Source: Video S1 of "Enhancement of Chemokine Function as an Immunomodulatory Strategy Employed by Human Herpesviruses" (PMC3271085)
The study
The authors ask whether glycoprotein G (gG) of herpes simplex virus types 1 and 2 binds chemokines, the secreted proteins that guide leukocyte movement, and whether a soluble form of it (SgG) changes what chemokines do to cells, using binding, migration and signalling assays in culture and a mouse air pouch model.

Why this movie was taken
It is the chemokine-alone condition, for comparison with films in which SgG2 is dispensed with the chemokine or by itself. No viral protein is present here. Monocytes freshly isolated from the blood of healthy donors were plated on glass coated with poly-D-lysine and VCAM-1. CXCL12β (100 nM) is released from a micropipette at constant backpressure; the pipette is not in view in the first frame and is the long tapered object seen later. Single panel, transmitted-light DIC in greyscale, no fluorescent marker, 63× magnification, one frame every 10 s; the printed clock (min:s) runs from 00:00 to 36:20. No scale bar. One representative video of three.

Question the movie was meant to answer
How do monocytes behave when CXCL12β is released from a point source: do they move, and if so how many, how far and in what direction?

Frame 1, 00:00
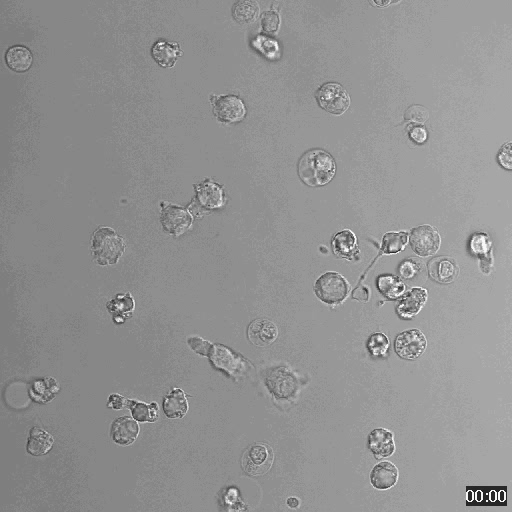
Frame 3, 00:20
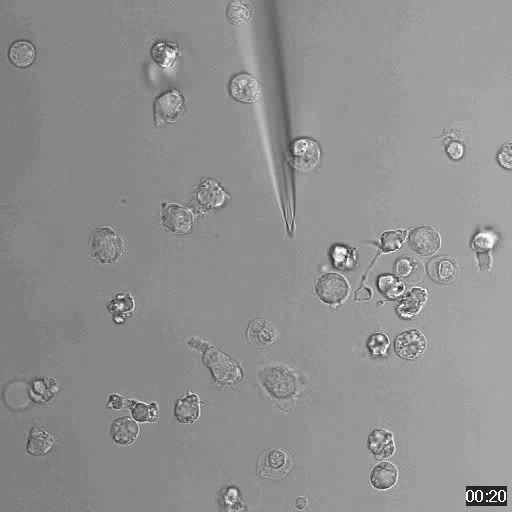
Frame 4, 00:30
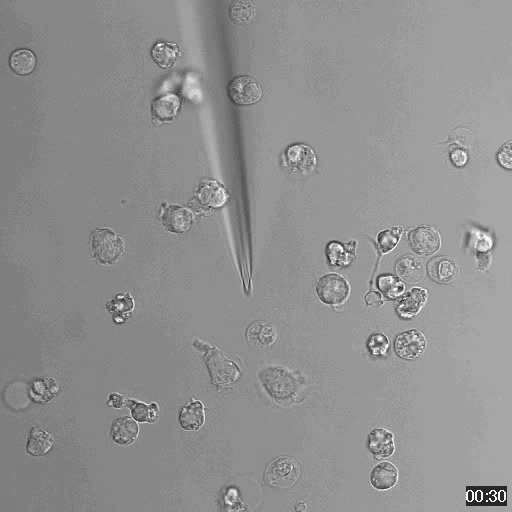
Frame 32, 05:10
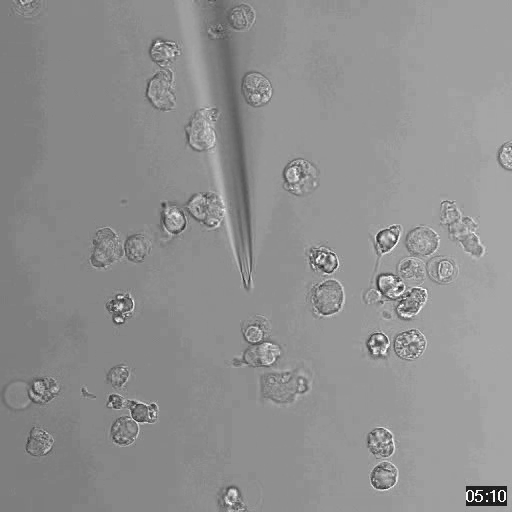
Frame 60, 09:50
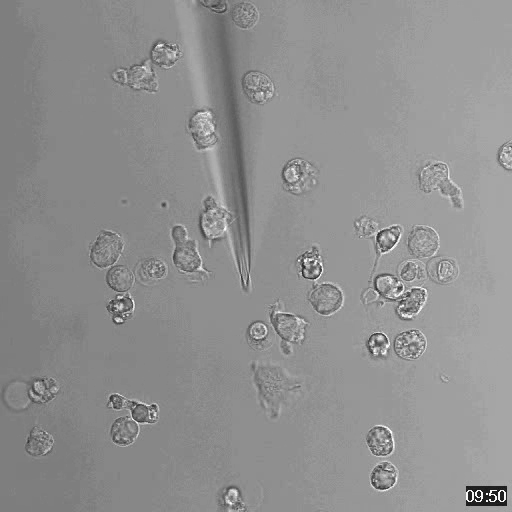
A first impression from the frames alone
Cells that later steer toward the source were already ruffled or polarized at or near the start. The touching pair and the elongated lower cell show ruffles or polarity before the pipette arrives. The cell that settles along the upper shaft is ruffled by the first minutes. The left-hand cell, which builds a tipward front at 25:10 and which the notes call smooth, has a rough, ruffled outline from 00:00 until about 08:00–12:00 and smooths only afterwards. No cell that stayed smooth from the start clearly becomes a tipward crawler. So baseline actin activity may predict who responds better than distance does, and CXCL12β may steer already motile cells more than it recruits resting ones. The link to cell state or subset is inference.

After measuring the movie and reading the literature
Already-ruffled monocytes supply the crawlers, with quiet pauses
In one film, the four traceable white blood cells that later turned toward the chemokine pipette were all rough or elongated at the start, but one of these, and one cell that landed later, had become round and quiet before responding to a moved pipette, so early shape does not show that the chemokine only steers moving cells.

What could not be tested comes first. Scoring was not blind, no viability or subset stain exists, and no second chemokine-alone film is available. My automatic roughness and activity scores did not separate responders from other cells, though texture and neighbours contaminate them. Only two frames precede the pipette.

By eye, the reader's list is largely right. All four tipward cells that can be traced to frame 1 were then ruffled or elongated. The left-hand cell later smoothed, its outline variation falling from 0.08-0.12 to about 0.06. One item must be dropped: the upper-shaft cell settled out of floating material after the pipette arrived, so its earlier state there is unknown.

The association is weak. Within 150 px of the first tip, four of five rough cells eventually turned tipward and none of three smooth ones did (p=0.14); two of the four touch each other. Only two of those four clearly approached the first source position, and three rough cells in the field did not approach. Without chemokine, in S3, rough cells also occur and none of three followed by eye reached the tip. Ruffling is therefore not caused by chemokine alone.

The 'steers rather than recruits' half is contradicted by two cells. The left-hand cell, round at frames 149-150, grew an edge signal that went from 128 degrees off the tip at frame 151 to within 30 degrees from frame 152 and 4 degrees at 158. The shaft cell, nearly round at frames 103-106, built a front by frames 109-115. Both followed a change to a wide tip brought nearer. At that time the tip was 43-53 px from the left-hand cell and 86-104 px from its unresponsive round neighbour, so distance is a live rival and the neighbour is not a matched control.

My preferred account, about 60%, is that some monocytes alternate between ruffled and round and can be oriented or restarted, while many smooth, granular or haloed cells cannot move here. The shapes and fronts are seen; a lasting competent class, cell health and chemokine as the trigger are untested. A nearly smooth cell on the right that later ruffled without crawling fits none of the accounts neatly.

The paper scores only migrating cells for 10 min, with a forward index near zero for chemokine alone. Dependence on prior polarity is known in neutrophil-like cells, in the opposite direction, and pipette-induced polarization of monocytic cells is published. This is a modest case of a known kind.

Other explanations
(1) First reader's: baseline actin activity predicts response better than distance, and CXCL12β steers moving cells more than it recruits resting ones; about 15% as stated. For: 4 of 4 traceable responders rough. Against: 2 cells responded from a nearly round state; 3 rough cells did not approach; p=0.14. (2) Local source strength or distance decides; about 20% as the main cause. For: both round-state responses follow a change to a wide tip and a closer one, 145-154 to 43-53 px for LH and 165 to 97 px for the shaft cell; the non-responding round neighbour was farther away. Against: Rsm at 85 px and a haloed cell at 45 px never crawled, and the ruffled spread cell at 99 px stayed; two of these may be unhealthy or fixed by spreading (inference). (3) Chance or scoring bias; about 5% as the whole account, but the sample cannot exclude it. (4) Flow or touch: loose cells are displaced between frames 2 and 4. Fronts toward the tip do not look like passive displacement by outflow, but no flow-only, chemokine-free tip change at such short distance was filmed.

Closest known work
Nearest: PMC8595366 (opened at passages): in HL60 neutrophil-like cells pre-stimulation state is related to outcome; reversing cells tended to be weakly polarized and slower. Same: starting state bears on response. Differs: optogenetic reversal in channels, and stronger polarity means less response. PMC2855346 (opened at passages): nearly identical pipette assay on THP-1 monocytes; cells polarize and moving the pipette reorients them; starting ruffling not scored in those passages. PMC3701696 (opened at passages): model of spontaneous excitable motility biased by gradients. PMC2649502 (opened at passages): leukocytes ruffle and polarize after microinjected attractant in vivo. Left as new: only a small, non-significant association in primary human monocytes and 2 cells restarting from a nearly round state.

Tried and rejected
Automatic segmentation merged touching cells and the pipette. Energy-following tracks jumped between cells. Whole-cell radius variation was dominated by neighbours. Circle-fit roughness worked for LH on a free arc but did not rank cells. I first used the round neighbour as a distance-matched control for LH; a check shows it was about twice as far from the tip when LH responded, so I withdrew that. Frame differencing (threshold 0.3) found no duplicated frames and large jumps only at frames 4 and 198. Seven literature searches returned no paper scoring pre-stimulus monocyte ruffling against tipward crawling.

